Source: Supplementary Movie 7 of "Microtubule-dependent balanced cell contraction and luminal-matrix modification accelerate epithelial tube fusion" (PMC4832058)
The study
The authors film living Drosophila embryos in which tracheal dorsal branches from the left and right sides meet at the dorsal midline. Each branch is led by a tip cell called a fusion cell, followed by stalk cells. They test what myosin, microtubules, E-cadherin and secretion do in the joining of the two branches.

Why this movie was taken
It is the myosin perturbation experiment. A dominant-negative myosin II heavy chain (GFP-DN-Zip) is expressed throughout the trachea with btl-Gal4, together with p120ctn-RFP, a marker of adherens junctions (cell-cell adhesion sites). One greyscale channel is shown, most likely p120ctn-RFP, although the frames do not label it. Top panel: x-y view. Bottom panel: a depth view of the same field (called y-z in the caption). The printed clock, read as min:s, runs from 00:00 to 107:55 over 38 frames, about 2 min 55 s apart. The scale bar is not defined in the movie caption; it is 10 µm in the related figure. No control is shown in this file.

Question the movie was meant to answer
When myosin is inhibited in tracheal cells, how do the paired branches, their junction marker and the shape of the fusion cells behave over time?

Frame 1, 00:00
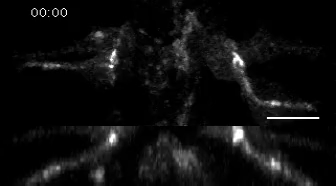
Two dorsal branches of the trachea, one from each side of the embryo, are approaching the dorsal midline, and no junction is yet evident between them. Each is tipped by a fusion cell, with a terminal cell beside it and stalk cells behind (PMC5117212). Normally the two fusion cells touch, build a new E-cadherin junction at the contact, and then shorten as their apical membranes are brought together. Membrane fusion through the pair finally makes one continuous lumen. Non-muscle myosin II is a likely source of the contractile force, and DN-Zip should weaken it throughout the tracheal cells; the test is whether the fusion cells still join and shorten.

The marker, most likely p120ctn-RFP, is concentrated in a bright patch near the front of each branch, hook-like on one side, probably the junction between fusion cell and first stalk cell. Fainter lines trailing laterally are probably stalk-cell junctions, and hazy arms without such lines are probably the terminal cells. The depth view shows both branches rising toward the midline. Faint haze ahead of each patch, clearest as a broad sheet on one side, is probably fusion cell body. The patches lie roughly 24 µm apart if the bar is 10 µm. The diffuse midline signal is not junction-like and may come from other tissue, so I cannot tell whether thin protrusions already touch.

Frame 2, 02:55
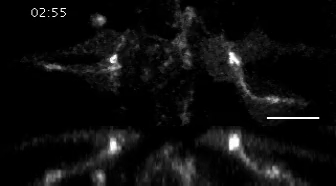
The two branches have still not joined: no p120ctn focus has appeared between them, so any contact has not yet matured into a detectable junction. One fusion cell-stalk junction has moved slightly toward the midline while its partner stayed put, narrowing their separation from about 24 to 23 µm if the bar is 10 µm. That is too small to separate advance of the branch from drift or local pulling.

In the depth view the whole field has shifted, probably embryo or focus movement rather than the branches sinking. More of the superficial tissue is now in view, and faint fusion cell bodies taper ahead of both patches toward the midline, supporting the earlier reading that the patches mark the rear of the leading cells. Both patches look more compact, and the hook has filled in. Junction remodelling or a change in tilt could do this, so it cannot yet be tied to DN-Zip.

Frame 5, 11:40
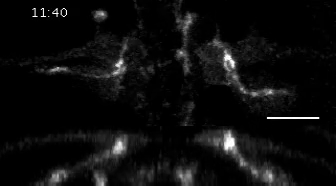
The two branches are drawing closer but have not yet visibly joined. The separation of their fusion cell-stalk junctions falls from about 23 to 21 µm if the bar is 10 µm, mostly in the first two steps. Both junctions move toward the midline, the one with the broad sheet ahead of it mostly later, so drift of the whole embryo cannot explain it. Bright spots farther back along the stalks shift inward by a similar amount, suggesting that the branches are carried forward rather than the fusion cells shortening. In wild-type embryos the branch tips are brought to the midline by dorsal closure of the epidermis (PMC5117212). The approach is therefore not blocked, but as DN-Zip is expressed only in the trachea, it says little about tracheal myosin.

One junction has opened from a solid patch into a small ring that persists. It is probably an adherens-junction belt around the apical surface at the lumen's end, newly resolved by remodelling or a change in tilt. Its partner remains a bent band. Faint fusion cell bodies still extend ahead of both, and no distinct p120ctn focus links them across the midline.

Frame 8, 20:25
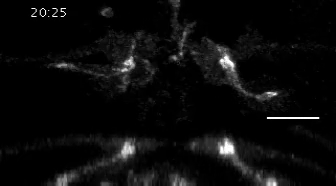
The branches keep closing on the midline, still without a visible join. The separation between their fusion cell-stalk junctions falls from about 21 to 19 µm if the bar is 10 µm, mostly early in the interval and then more slowly. One branch does most of the moving. Its rear stalk spot follows by a shorter distance, while the partner's rear spot does not advance, so the stalks may be stretching slightly as their fronts move. That implies force applied near the front, but not necessarily by the fusion cells themselves: in wild type the branch tips are attached at the edge of the dorsal epidermis and travel with it during dorsal closure (PMC5117212). Advance under DN-Zip therefore need not mean that the tracheal cells are generating the pull.

The fusion cell fronts also approach: in the depth view their faint haze now nearly meets, and a rounded outline, probably a cell edge, appears ahead of the more mobile junction. Thin protrusions could already touch unseen. The small midline spot is not convincing as a new contact, because it was there earlier as part of the midline signal. That junction has gathered from a bent band into a compact knot, while its partner's ring is less open, by remodelling or tilt.

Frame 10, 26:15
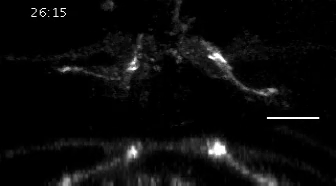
The two fusion cells have probably now met, or nearly so. In the depth view, the dark gap between their faint bodies fills progressively until a continuous band spans the midline, although overlap in projection or midline tissue could also bridge it. Small p120ctn spots lie between the branches and may be early contacts, but none is yet a clear junction.

The separation between the fusion cell-stalk junctions falls from about 19 to 16 µm if the bar is 10 µm, mostly in the second half. The branch that lagged before now does most of the moving: its junction advances while its rear stalk spot barely moves, so that stalk lengthens. The force again acts near the front, but it could come from the fusion cell or from the closing epidermis that carries it. The partner's junction and rear spot shift together.

The advancing junction loses its compact ring form, puts a small p120ctn focus ahead of it, then becomes an elongated, forward-pointing patch. Junction remodelling under tension could do this, as could tilt. Advance continues with DN-Zip present; fusion cell shortening remains untested.

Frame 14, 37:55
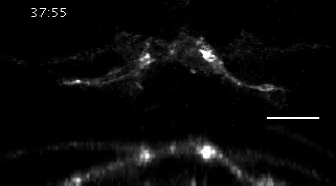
The fusion cells have probably made contact and begun a new junction, even with DN-Zip present. A small p120ctn focus between them flickers at first, but by the end it is distinct at matching positions in both views, roughly midway between the two fusion cell-stalk junctions. It is much weaker than those junctions, so adhesion material may only be starting to gather; a chance spot from midline tissue remains possible, though that tissue's signal has largely faded.

The separation between the fusion cell-stalk junctions falls fairly steadily from about 16 to 12 µm, if the bar is 10 µm, with both moving inward by similar amounts. If the focus marks the contact, the fusion cell pair is now shortening, although overlapping cell fronts could mimic this. One stalk is stretched, its rear spot staying put; the other's rear spot follows. Residual myosin or a myosin-independent process could drive this, and without a control the rate cannot be judged normal or slow.

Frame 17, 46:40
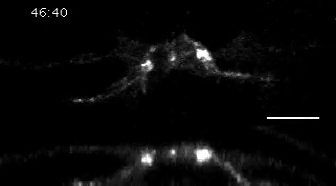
The two fusion cells are consolidating their contact, so myosin inhibition has not prevented new junction assembly here. The p120ctn focus between them persists and, in the depth view, condenses from a faint vertical smear into a compact bright spot by the end. E-cadherin complexes are probably clustering there, which makes the earlier concern about a chance midline spot less likely. The focus is still much smaller than either fusion cell-stalk junction, and no open ring or lumen is evident.

Shortening, by contrast, has slowed. The fusion cell-stalk junctions close from about 12 to 11 µm, if the bar is 10 µm, almost entirely within the first three minutes, and then hold. Weakened contractility could cause this, but so could a normal pause while adhesion builds; without a control the two cannot be separated.

The two stalks shift in opposite directions along the embryo's axis, probably because surrounding tissue shears. The contact holds despite this, suggesting that it can bear some load. One fusion cell-stalk junction again shows a ring-like outline, through remodelling or tilt.

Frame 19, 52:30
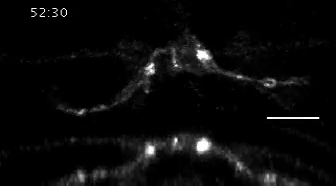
The contact between the fusion cells persists while the pair barely shortens, so adhesion is maintained with DN-Zip present even though the cells are not contracting quickly. The p120ctn focus between them lengthens first into a short streak and then into a thin line about 3 µm long, if the bar is 10 µm, brightest at one end and much fainter along the rest. In the depth view it also stretches vertically. Cadherin complexes may be spreading along the rim of the contact, although tilting of the contact face, or a cell edge running into it, could give the same line. A fine arched line now links this contact back to one fusion cell-stalk junction, probably marking that fusion cell's edge.

The fusion cell-stalk junctions draw closer by only about 0.5 µm, to 10.5 µm, with one doing nearly all the moving. That is slow, but without a control it cannot be assigned to myosin loss.

The ring-shaped junction along one stalk, visible earlier and then lost, comes clearly back into view, mainly because the tissue has shifted upward and deeper stalk is within the imaged depth.

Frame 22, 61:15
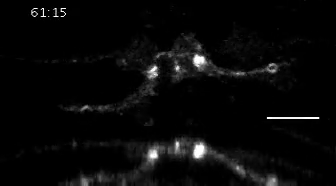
The fusion cell pair shortens again, but in one step, so enough force to pull the cells inward remains under DN-Zip. The fusion cell-stalk junctions hold about 10.5 µm apart at first, drop to about 9 µm within one three-minute step, then hold again, if the bar is 10 µm. Both move toward a nearly stationary contact, which ends about midway between them. One stalk's rear spot follows its junction, while the other stalk's ring stays put, so that stalk lengthens slightly. Intermittent pulling, by residual myosin or another motor, could produce such steps, as could sudden tissue movement.

The contact itself has not visibly enlarged. From above, its p120ctn line shrinks back to a compact spot with a faint tail, dimming slightly and then recovering, while in the depth view it remains an upright streak. It may be a small contact face seen nearly edge-on, whose apparent length changes with tilt. The fine arched line now continues faintly to the second fusion cell-stalk junction, probably as a cell edge. No open ring or continuous lumen is visible.

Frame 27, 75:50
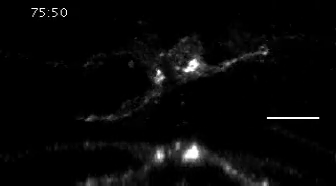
The fusion cell pair shortens substantially despite DN-Zip, and somewhat more on one side. The fusion cell-stalk junctions close from about 9 to 6.6 µm, if the bar is 10 µm, beginning after the first three minutes and pausing once. The presumed p120ctn contact starts about midway, some 4.5 µm from each junction. The last separate contact spot lies about 3.7 µm from one junction and 2.8 µm from the other, so both fusion cells have compacted, one moderately more than its partner. That cell's body rounds into a dome to the side, as expected if its volume is displaced while its ends approach. Residual myosin or another motor could pull the ends together. Both stalks now follow inward, so tissue movement may help.

The contact focus becomes a short oblique line with several spots, then fades to a faint spot beside the nearer junction, which splits and elongates toward it. If part of the contact has already joined that extension, the imbalance is larger than the remaining spot suggests. Adhesion material may be merging there, though projection overlap could mimic this. No contact ring or continuous lumen is evident, so fusion remains unproven.

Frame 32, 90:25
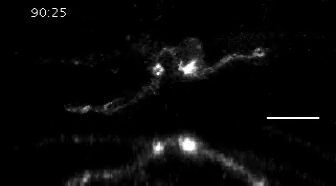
The fusion cell pair has nearly stalled, with the shortening left lopsided. The fusion cell-stalk junctions stay about 6.5 µm apart, if the bar is 10 µm, and only the last step brings them to about 6 µm, too close to frame-to-frame variation to call renewed contraction. Their earlier offset along the embryo's axis largely disappears, probably through tissue shear.

The contact focus now repeatedly touches and finally merges with the larger junction, leaving a blunt prong facing the partner. That fusion cell has probably compacted almost completely, bringing its two junctions together, while its partner still spans most of the remaining gap. Uneven residual force could produce this under DN-Zip, though projection overlap could exaggerate it. The partner's junction stays small and resolves into a ring, probably an apical belt seen end-on.

The compacted cell's dome persists with a clearer rim, and a fine arch from the partner's junction meets it, suggesting that both cell bodies bulge sideways. No continuous lumen is evident.

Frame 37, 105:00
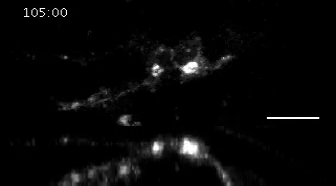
The fusion cell pair has stopped shortening and, if anything, relaxes slightly: the fusion cell-stalk junctions drift from about 6 to 6.5 µm apart in both views, if the bar is 10 µm. The closer approach last time was therefore not renewed contraction. The larger junction loses its blunt prong, which may account for some of this widening. Weak contractility under DN-Zip could leave the pair unable to close the last gap, as could an arrest at a later fusion step. A normal final spacing is unlikely: in the control pair of Supplementary Movie 13 the two junctions close onto the contact until they are only about 1.5-2 µm apart, if its bar is also 10 µm.

The cell outlines become clearer. The partner's arch extends down to the larger junction, and the two fusion cells end as rounded bulges side by side with a shared border. This supports the lopsided reading, in which the partner cell spans the gap and the contact sits against the larger junction. No separate contact ring or continuous lumen is evident.

The stalk behind the compacted cell descends more steeply, and its rear ring leaves the imaged depth, probably as surrounding tissue moves.

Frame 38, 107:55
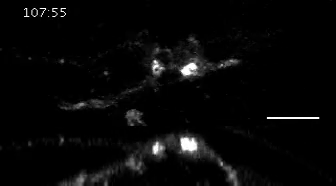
The fusion cell pair ends the movie still stalled. Its fusion cell-stalk junctions stay about 6-6.5 µm apart, if the bar is 10 µm, so the slight relaxation suggested last time is within measurement variation. The smaller junction again opens into an elongated ring, probably an apical belt seen from a new tilt. The larger one stays compact, and no separate contact ring or continuous lumen is evident. Faint fusion cell material still bridges the gap and domes above it in depth, consistent with the two cells staying attached, although their outlines are less distinct.

Overall, DN-Zip did not prevent approach or probable contact, and the junctions closed by about half after contact (12 to 6 µm). What remains is a persistent gap and apparently uneven compaction. The gap is several times wider than the 1.5-2 µm reached by the control pair of Supplementary Movie 13, if the bars match, so incomplete contraction is the likeliest reading. A delay beyond the end of filming, or an arrest at a later fusion step, cannot be excluded from one pair.

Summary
Each fusion cell at the tip of a tracheal dorsal branch meets its partner at the midline, builds an E-cadherin junction and shortens so that the two lumens can join. With DN-Zip present, the branches still advance. The fusion cell-stalk junctions close from about 24 µm at 00:00 to 19 µm at 20:25 and 16 µm at 26:15, assuming a 10 µm bar. One stalk, then the other, stretches, so force acts near the front, but in wild type dorsal closure of the epidermis brings the tips to the midline (PMC5117212), so this phase is a weak test of tracheal myosin. The fusion cells probably touch between 26:15 and 37:55, and a compact p120ctn focus marks their likely contact by 46:40.

Shortening is then intermittent. The junctions are about 11 µm apart at 46:40, 9 µm at 61:15 and 6.6 µm at 75:50. The contact focus ends up nearer one junction and merges with it by 90:25, so one fusion cell seems more compacted while its partner spans the gap. The junctions then stay about 6-6.5 µm apart until 107:55, with no continuous lumen evident. This marker does not label the lumen directly.

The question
The movie answers this partly. Under DN-Zip the paired branches still approach (00:00, 20:25), probably form a new junction (37:55, 46:40) and shorten (46:40 to 75:50). The fusion cells become rounded and apparently unequal (75:50, 105:00), and two separate junctions persist to the end (107:55). The file has no control, but others from the study help. In the control pair of Supplementary Movie 13, labelled with E-cadherin, the flanking junctions close from about 15 to 1.5-2 µm, if its bar is 10 µm, with the contact near the middle. In Supplementary Movie 6, which uses the same p120ctn marker without DN-Zip, the pair that shortens loses about 60% of its spacing in roughly 14 minutes; here the loss is about 40% in the hour after 46:40. In this pair, then, myosin inhibition did not prevent contact, but contraction looks slow and incomplete. One pair cannot show how typical this is, how fully myosin was inhibited or whether the lumens fused.

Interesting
1. One fusion cell seems to compact more than its partner (61:15 to 90:25). Force may be poorly balanced across the contact, or the cells may differ in DN-Zip level or age. Confidence is low to moderate: projection could exaggerate it, and in the shortening pair of Supplementary Movie 6 the contact also merges with one junction first. Labelling each cell's membrane and measuring GFP-DN-Zip in many pairs, with controls, would test this.

2. Shortening comes in steps separated by pauses, notably before 61:15, and then stalls. Residual myosin or a microtubule motor could pull intermittently. Confidence is low for the steps, since tissue movement could contribute, and moderate for the stall. Faster imaging with a myosin reporter, microtubule disruption and laser cuts of the stalk would separate these sources.

3. The contact's p120ctn signal never becomes a strong, lasting junction. It appears as a line (52:30), returns to a spot (61:15), then merges with a neighbouring junction (90:25). In the control of Supplementary Movie 13 the contact stays bright and both flanking junctions close onto it. Weak tension may leave cadherin poorly stabilised, or tilt may hide a ring. Confidence is low to moderate, because the markers differ. Tagged E-cadherin with a lumen marker and photobleaching recovery would help.

